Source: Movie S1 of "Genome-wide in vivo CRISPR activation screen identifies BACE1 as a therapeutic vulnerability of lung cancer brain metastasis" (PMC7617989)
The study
The authors use a genome-wide CRISPR activation screen in mice to look for genes that affect spread of human lung adenocarcinoma to the brain, then test one candidate, the protease BACE1, in cell migration, spheroid and mouse assays.

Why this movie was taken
It belongs to a spheroid invasion assay in Matrigel and is the comparison for Movie S2, in which BACE1 expression is activated. The cells are CRUK0733-XCL-GLD, a patient-derived primary lung adenocarcinoma line described as non-metastatic, carrying dCas9-VP64, GFP and luciferase, here without BACE1 activation. The frames carry no condition label, so this rests on the file name and caption; whether a control guide RNA is present is not stated. Single panel, grey transmitted-light Incucyte images; no fluorescence is shown. Printed clock runs from 0 to 10 d 20 h 39 min, 43 frames, about 6 h apart on average. Scale bar 1.00 mm; printed field 4.34 x 3.25 mm.

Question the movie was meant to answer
How do the cell cluster and the area around it change over time in these cells without BACE1 activation?

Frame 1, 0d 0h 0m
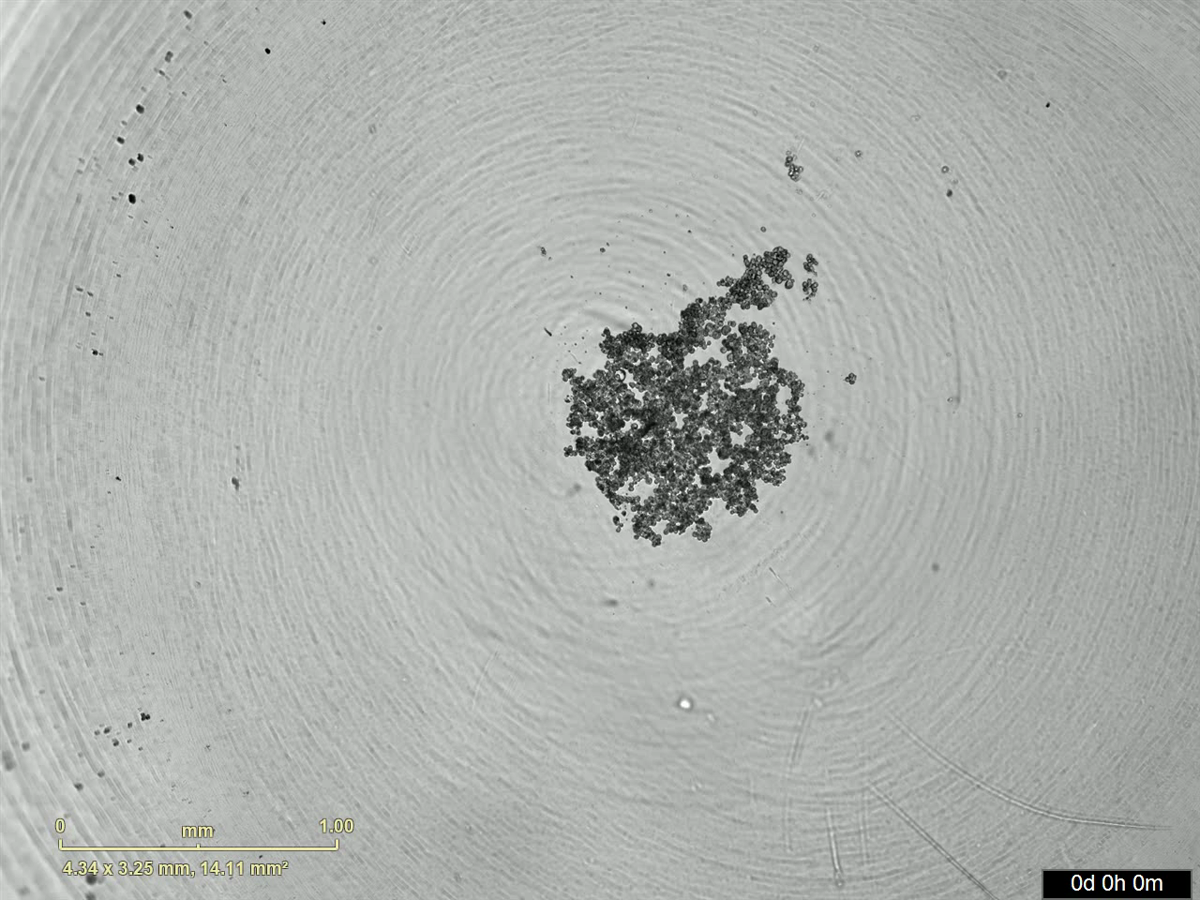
Lung adenocarcinoma cells are gathered into one cluster for a test of whether they stay together or invade Matrigel, a basement-membrane extract rich in laminin and collagen IV. In epithelial cells generally, E-cadherin and an intact actin cytoskeleton draw loose cells into a compact spheroid [PMC6361217]. To invade, cells grip matrix through integrins, push out actin-driven protrusions and often cut or deform the gel, leaving singly or as cohesive strands. BACE1 is a membrane protease that sheds parts of other surface proteins; here it is not activated, so the movie shows this line's baseline behaviour. Proliferation can also enlarge a cluster, so growth alone would not prove invasion.

At time zero the cells form a loose aggregate rather than a mature spheroid. The main mass, roughly 0.8 to 0.9 mm across, consists of rounded, individually distinguishable cells in clumps and chains with open gaps between them, so adhesion has joined neighbours without closing the structure. No elongated cells or protrusions are resolved at its ragged edge. One arm of equally round cells and a few separate clumps lie to one side, probably left by settling or pipetting rather than migration. Transmitted light cannot show viability or whether any gel yet surrounds the cells.

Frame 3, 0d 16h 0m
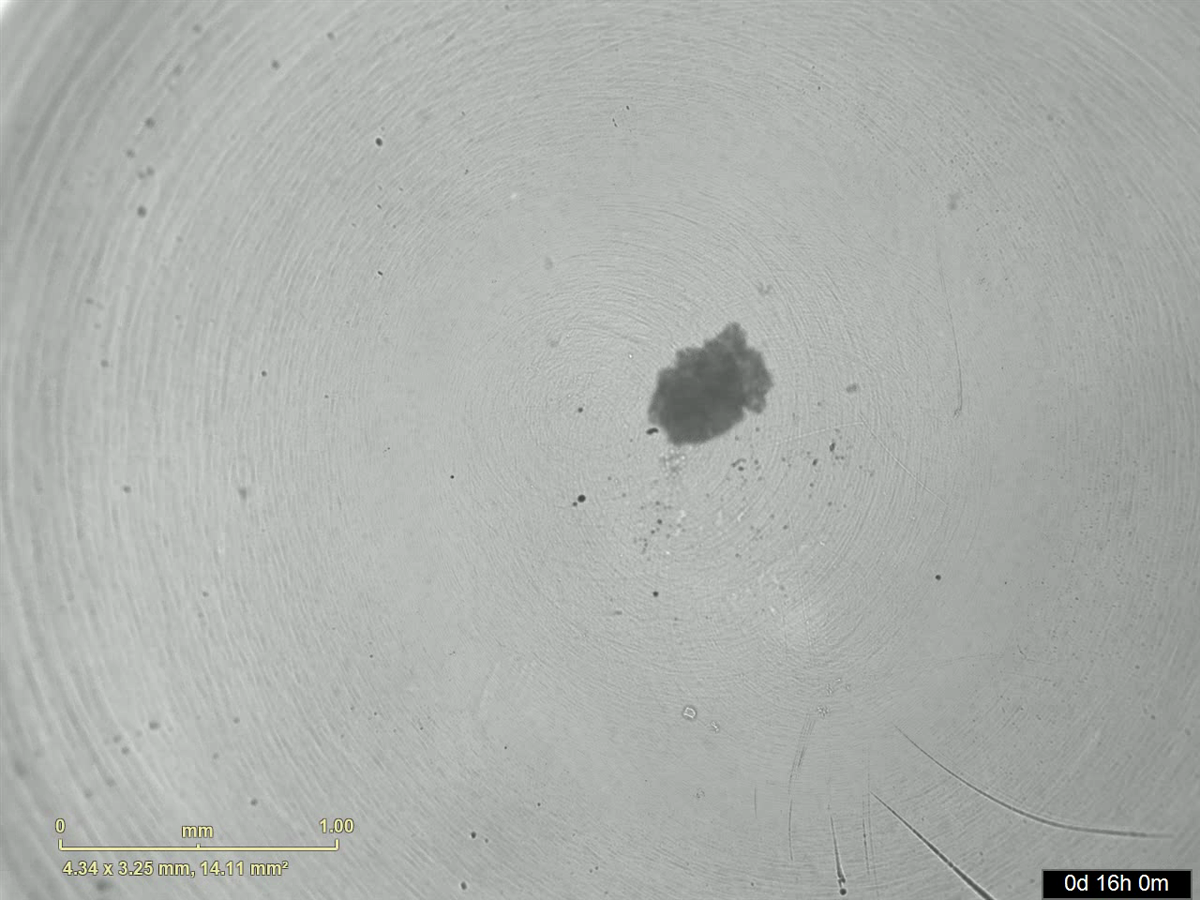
The tumour cells are pulling themselves together into a compact, three-dimensional aggregate. Within the first 8 h the gaps close and the side arm shortens into the main mass, leaving a tight cobblestone with blunt projections, and the footprint already falls about threefold. By 16 h the projections are mostly absorbed, the body is just under 0.5 mm long and its footprint is four to five times smaller than at the start. The cells probably pile up and pack closely rather than disappear. Softer focus accounts for some of the lost cell outlines, and the centre transmits no less light than before, so thickening is inferred from the shrinking footprint.

In other epithelial cells E-cadherin and actin drive this aggregation [PMC6361217]; actomyosin contraction may add to it, but neither is imaged here. Such free rearrangement suggests that no stiff gel holds the cells. The small particles scattered across the vacated area are probably debris or dead cells that never joined; their new arrangement by 16 h, with the change of focus, probably reflects fluid movement or handling. No invasive strands are resolved, so cohesion dominates so far.

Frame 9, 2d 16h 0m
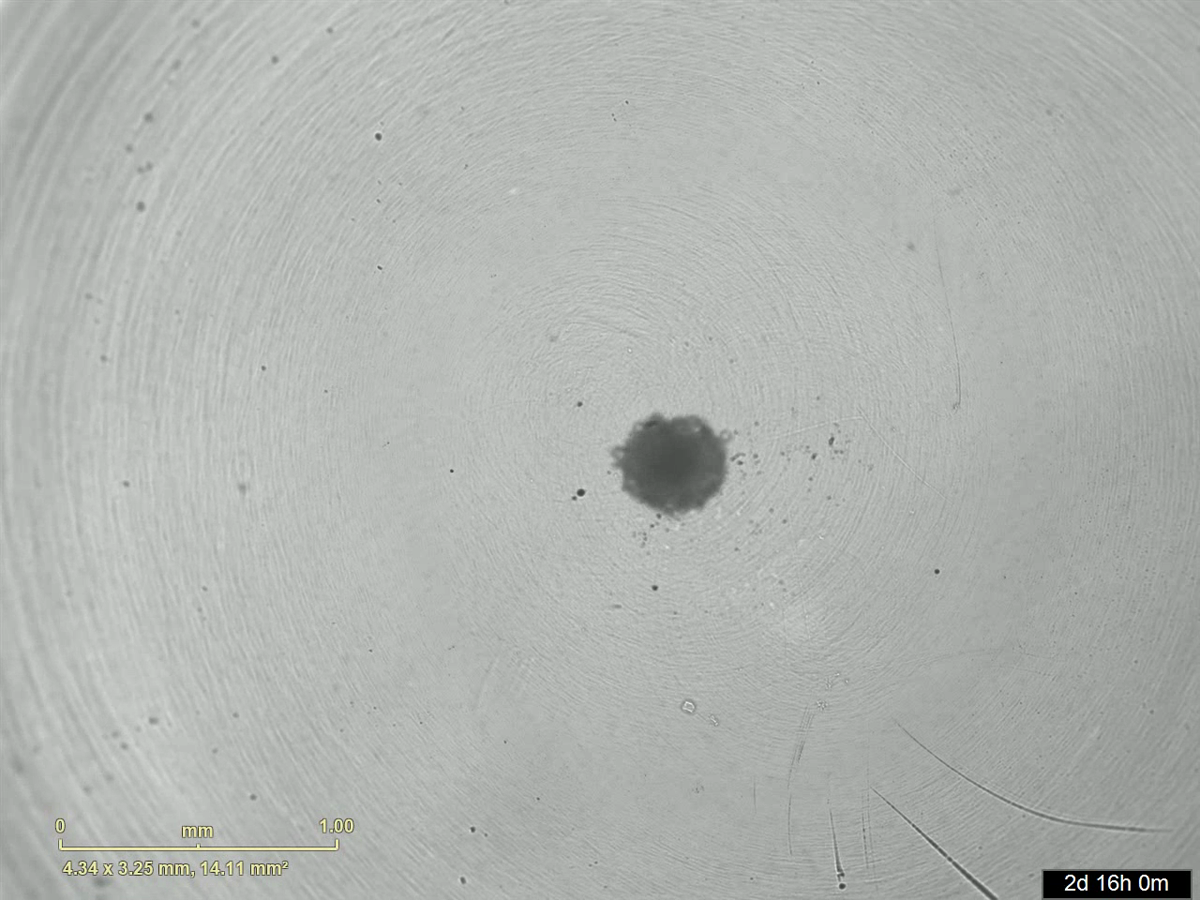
The cohesive tumour cell aggregate is rounding into a true spheroid. By 1 d 0 h the whole body has moved about 0.3 mm relative to the debris and changed orientation, while the nearby debris kept its arrangement; afterwards it hardly travels. One step as a unit suggests passive settling or handling rather than migration, and shows that no firm matrix was holding it.

Over the next day and a half its angular, elongated outline becomes nearly circular, about 0.35 to 0.4 mm across, with a darker, thicker centre. Cells exchanging neighbours under adhesion and cortical tension probably minimise the exposed surface, much as a liquid drop does. The footprint does not clearly grow, so any proliferation is masked by compaction or balanced by loss.

From about 1 d 16 h, rounded, cell-sized bulges appear at the rim and vary between frames. They could be loosely held, dividing or dying cells, or early buds; none extends into a strand, so invasion is still not evident.

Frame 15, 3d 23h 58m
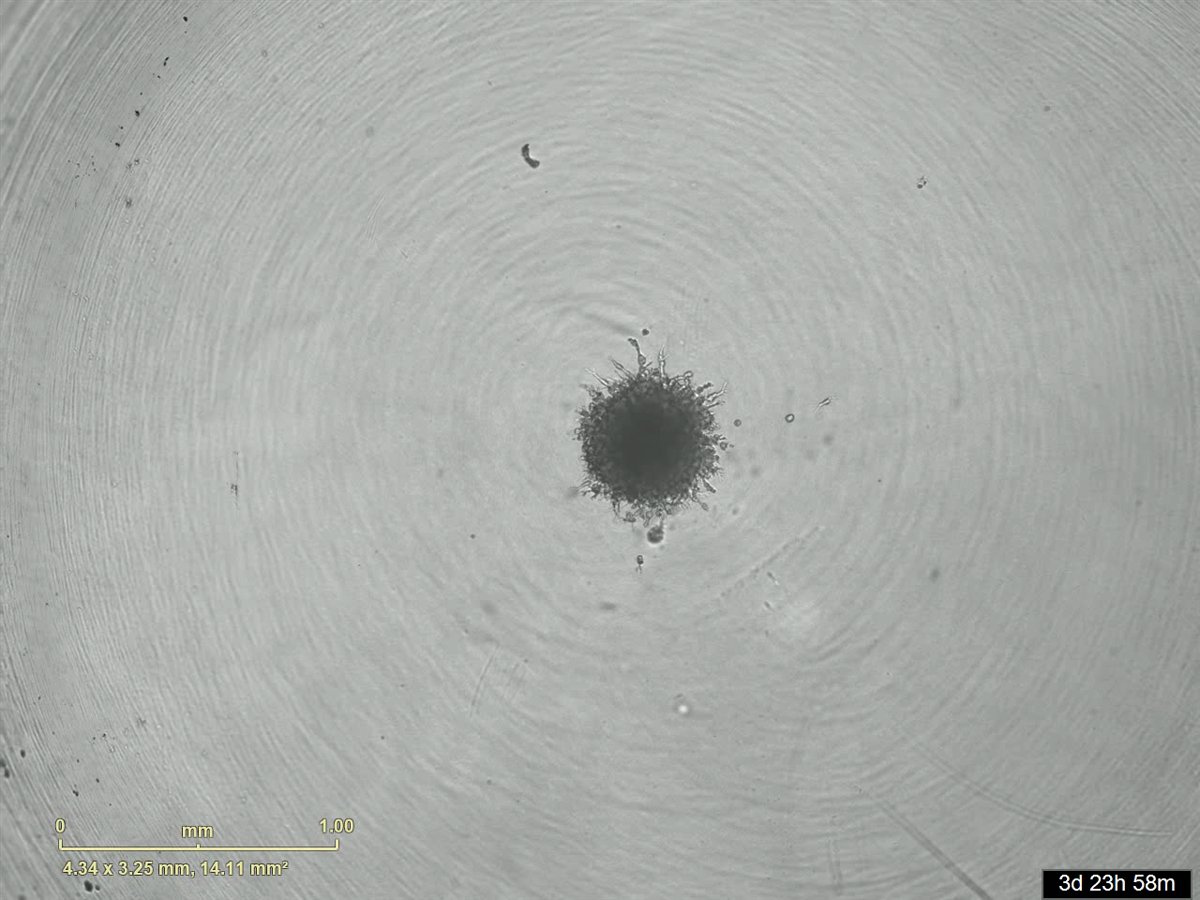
The spheroid has switched from rounding up to invading: its rim cells now extend into the surrounding matrix. Between 2 d 16 h and 2 d 20.7 h the loose debris is rearranged and folded, streaky texture fills the well, probably marking Matrigel addition. Until then the body had held at about 0.38 mm.

Short spikes appear by 3 d 0 h, lengthen by 3 d 8 h, and form a nearly complete fringe by 3 d 16 h. The dense body now spans about 0.5 mm and its fringe reaches 0.6 to 0.65 mm, with the longest processes 0.1 to 0.15 mm long. Rim cells are probably gripping laminin and collagen through integrins and pushing with actin. Proteolysis may help but need not: ovarian cancer spheroids enter Matrigel even with matrix metalloproteinases blocked [PMC2519089]. Proliferation may widen the body but would not by itself make radial spikes.

Single-cell escape starts almost as early. A few elongated cells sit just off the rim by 3 d 8 h, and by 3 d 16 h one lies about 0.35 mm out, though the intervals leave their tracks uncertain. The rounded clump newly seen beside the rim could be shed or dying cells. So these cells invade Matrigel without BACE1 activation; "non-metastatic" does not mean non-invasive here.

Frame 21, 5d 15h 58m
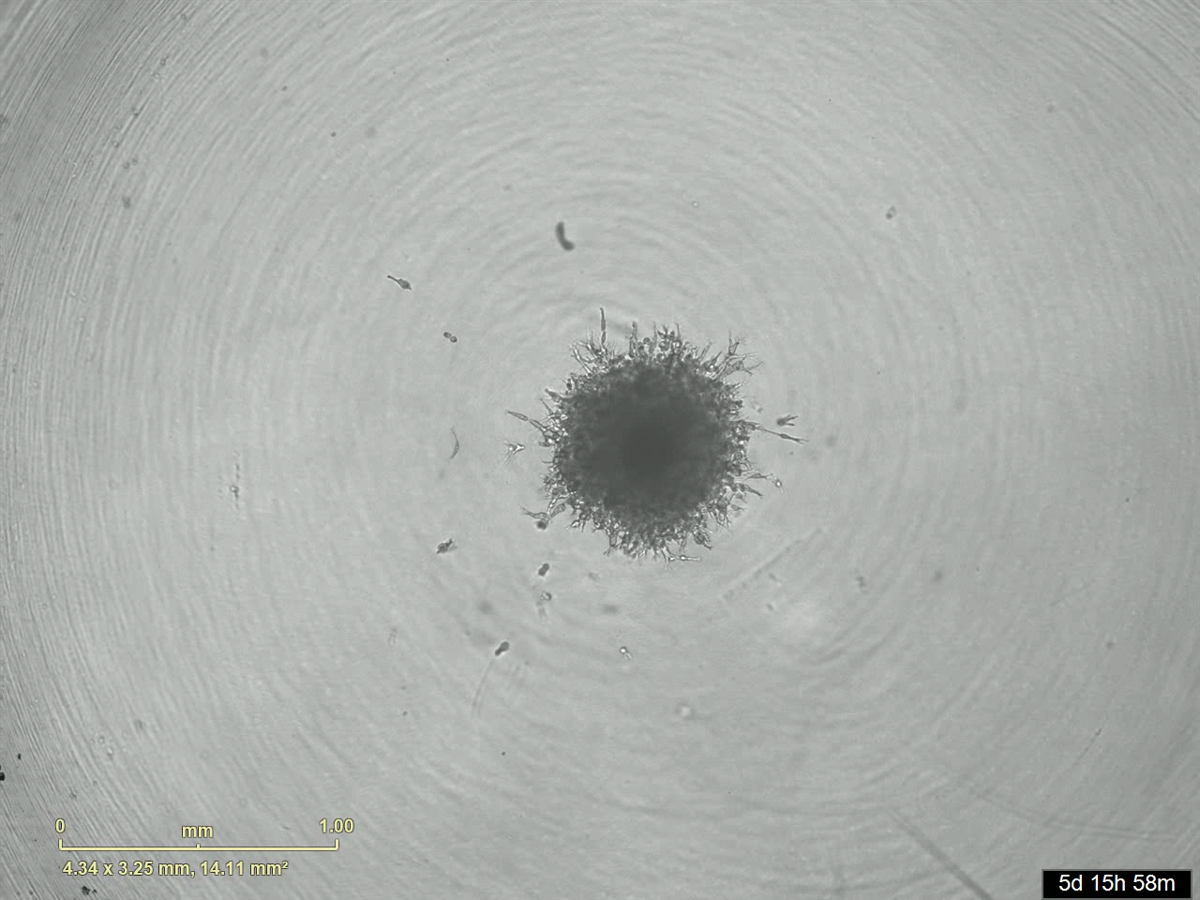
The spheroid is growing and invading together. Its dense body widens steadily from about 0.5 to 0.7 mm, roughly doubling its footprint, while the radial fringe stays about 0.1 to 0.15 mm deep. The main mass therefore advances behind its leading protrusions, probably through proliferation plus outward movement, though spreading could contribute.

From 4 d 8 h, more elongated or branched cells appear beyond the fringe, and some now lie more than 0.5 mm from the dense rim. Their successive positions support escape, probably by front-to-rear polarity and integrin grip, but individual tracks remain uncertain. The shed-looking clump moves about 0.4 mm in 8 h and later partly reverses, so it may be a motile cluster rather than dead cells; it is not recognisable by 5 d 8 h.

Two debris pieces on different bearings drift toward the spheroid, the nearer by about 0.3 mm and the farther by less, while fixed marks stay put. Actomyosin traction is probably drawing the gel inward, though gel settling or flow could contribute.

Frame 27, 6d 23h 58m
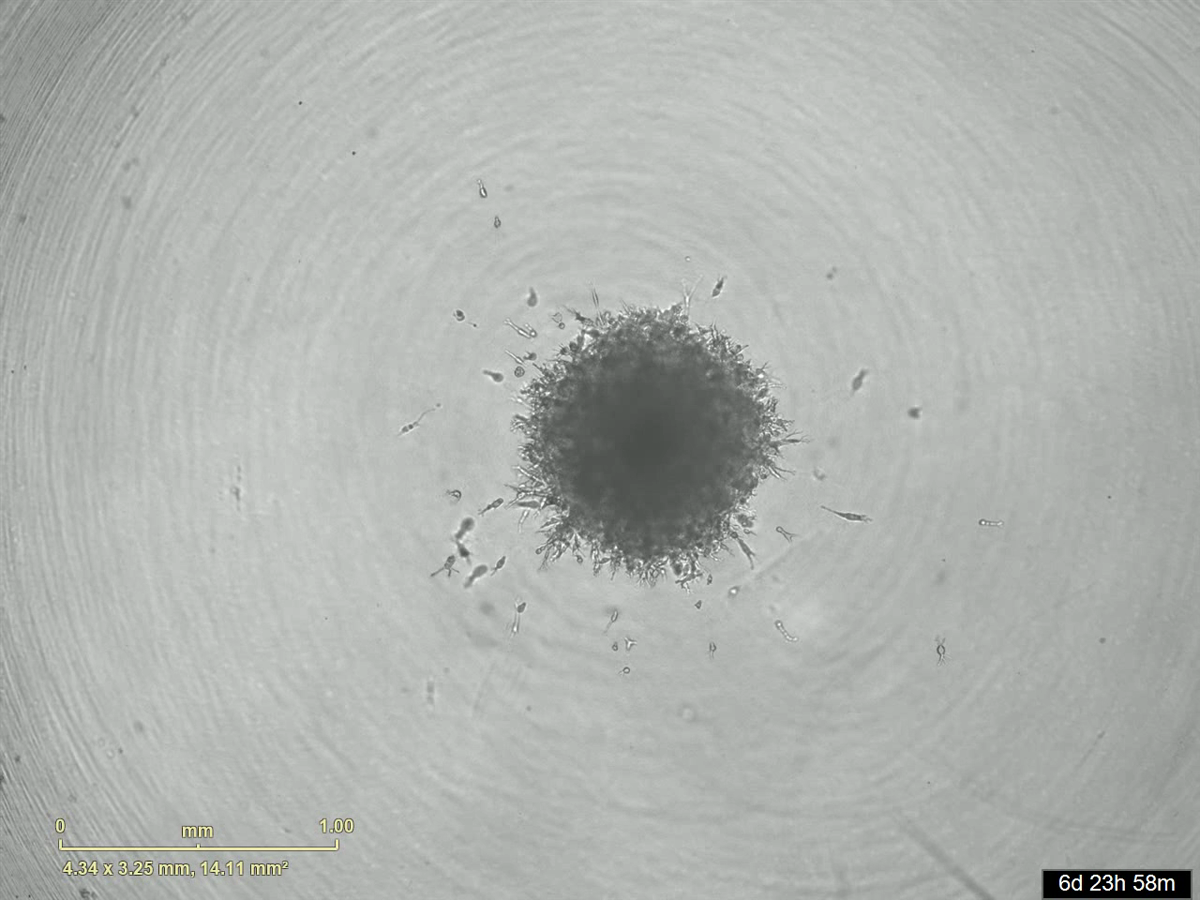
The spheroid keeps enlarging while more tumour cells escape into the matrix. Its dense body widens steadily from about 0.7 to 0.9 mm, a footprint gain of roughly 60 to 70%. The continuous fringe is now shorter, mostly under 0.1 mm, as though the advancing mass is overtaking its leading cells. Proliferation probably supplies much of this expansion, with outward movement adding to it. In other spheroids this wide, the core often lacks oxygen, but its darkness here reflects thickness and cannot show necrosis.

Separate spindle-shaped or branched cells roughly double in number and surround the spheroid, some about 0.8 mm from its rim. Several gather loosely on one side; divisions after escape could add to the count.

The nearer debris piece moves in until it meets the rim and is lost there, while the farther one travels about 0.3 mm almost straight inward. This strengthens the case for cell-generated traction on the gel, against which the escaping cells move outward.

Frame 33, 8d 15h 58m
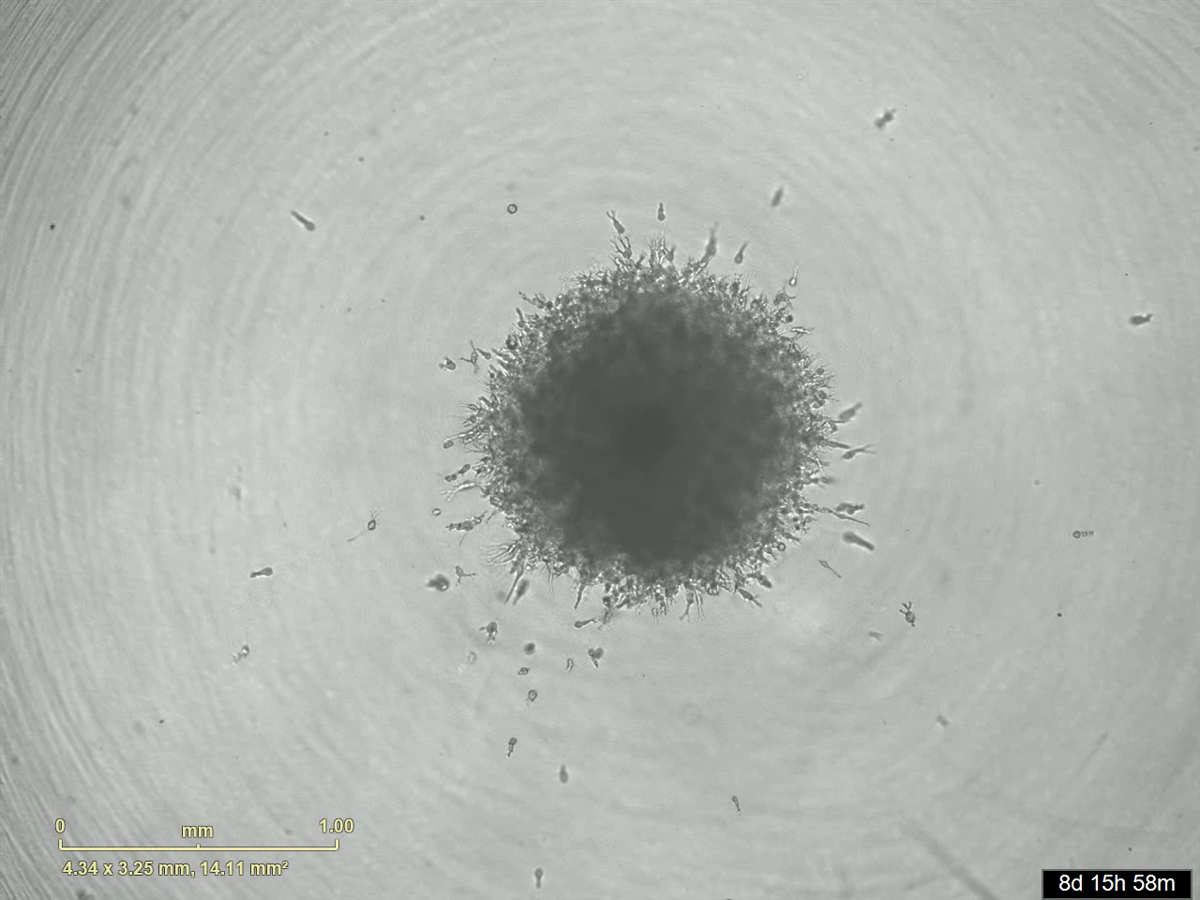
The spheroid keeps expanding behind its invasive front while escaped cells carry on far ahead of it. The main mass widens from about 0.9 to 1.2 mm without an evident pause, a footprint gain of some 70 to 80%. Its thinner outer zone, where individual cells are resolved, also broadens, so loosening and outward movement of rim cells probably add to proliferation. A fringe of roughly 0.1 mm persists, and elongated cells lie just beyond its tips, as expected if leaders keep detaching.

Two escaped cells can now be followed with reasonable confidence: each travels about 0.9 to 1 mm in 40 h, turning on the way, and one ends about 1.2 mm from the rim. This supports persistent single-cell migration, not passive shedding. The loose gathering beside the spheroid thins, through dispersal or being overtaken.

Two debris specks meanwhile drift about 0.3 mm inward, consistent with continuing traction on the gel.

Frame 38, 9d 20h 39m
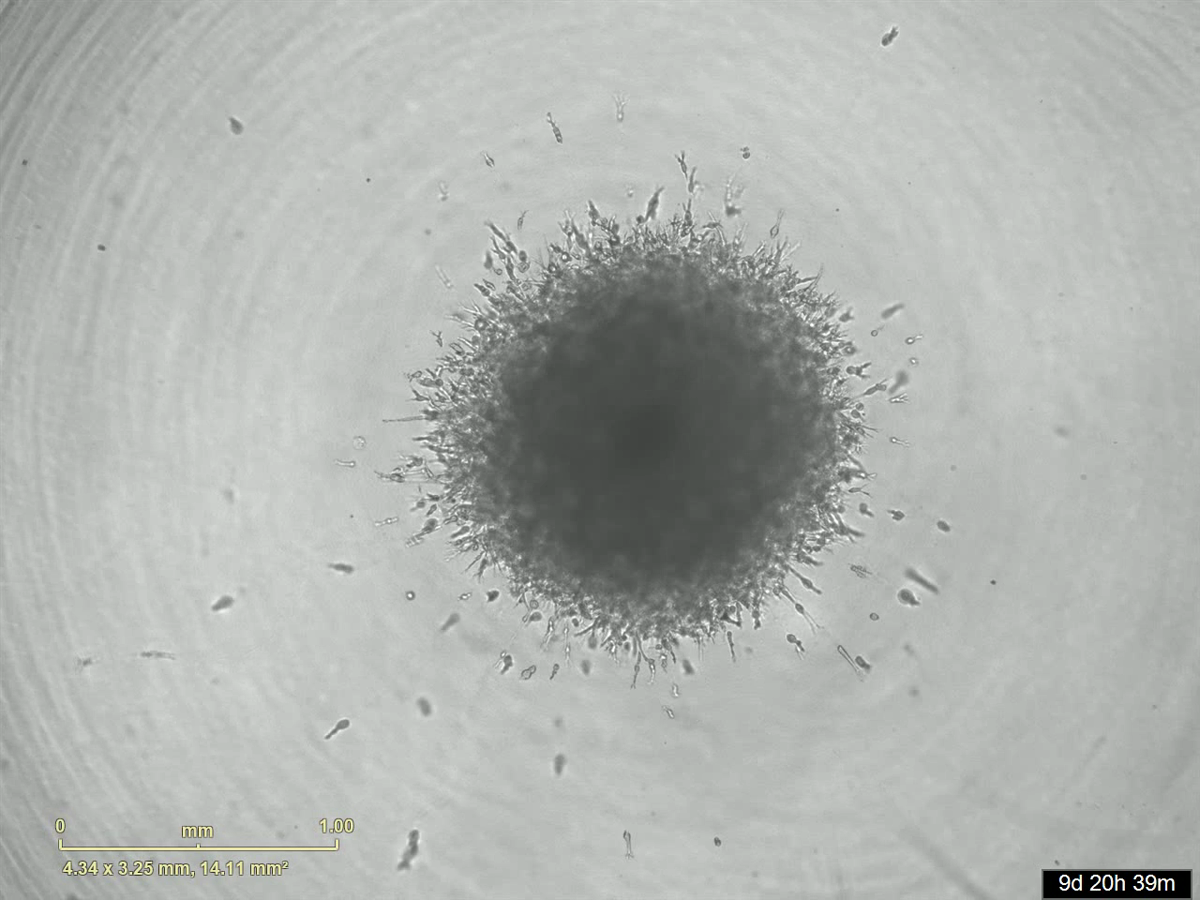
The spheroid is still advancing as a mass, and its escaped cells now show that they do not all move outward. The body widens steadily from about 1.2 to 1.4 mm, a footprint gain of around 45%. Its loosened outer zone stays crowded with radially aligned, spindle-shaped cells, and more separate cells appear just beyond it. Continued proliferation plus detachment of rim cells would explain both.

Two distant cells move 0.3 to 0.4 mm farther out, while debris specks on opposite sides drift 0.2 to 0.3 mm inward. These cells therefore move against the apparent gel drift. Another escaped cell, probably one of the two that had travelled far outward earlier, instead comes about 0.8 mm back toward the spheroid within 24 h, faster than the debris, so passive drift alone is an unlikely cause. It may be turning at random, or following matrix strained by the spheroid's pull or a soluble cue. This qualifies my earlier picture of uniformly outward migration.

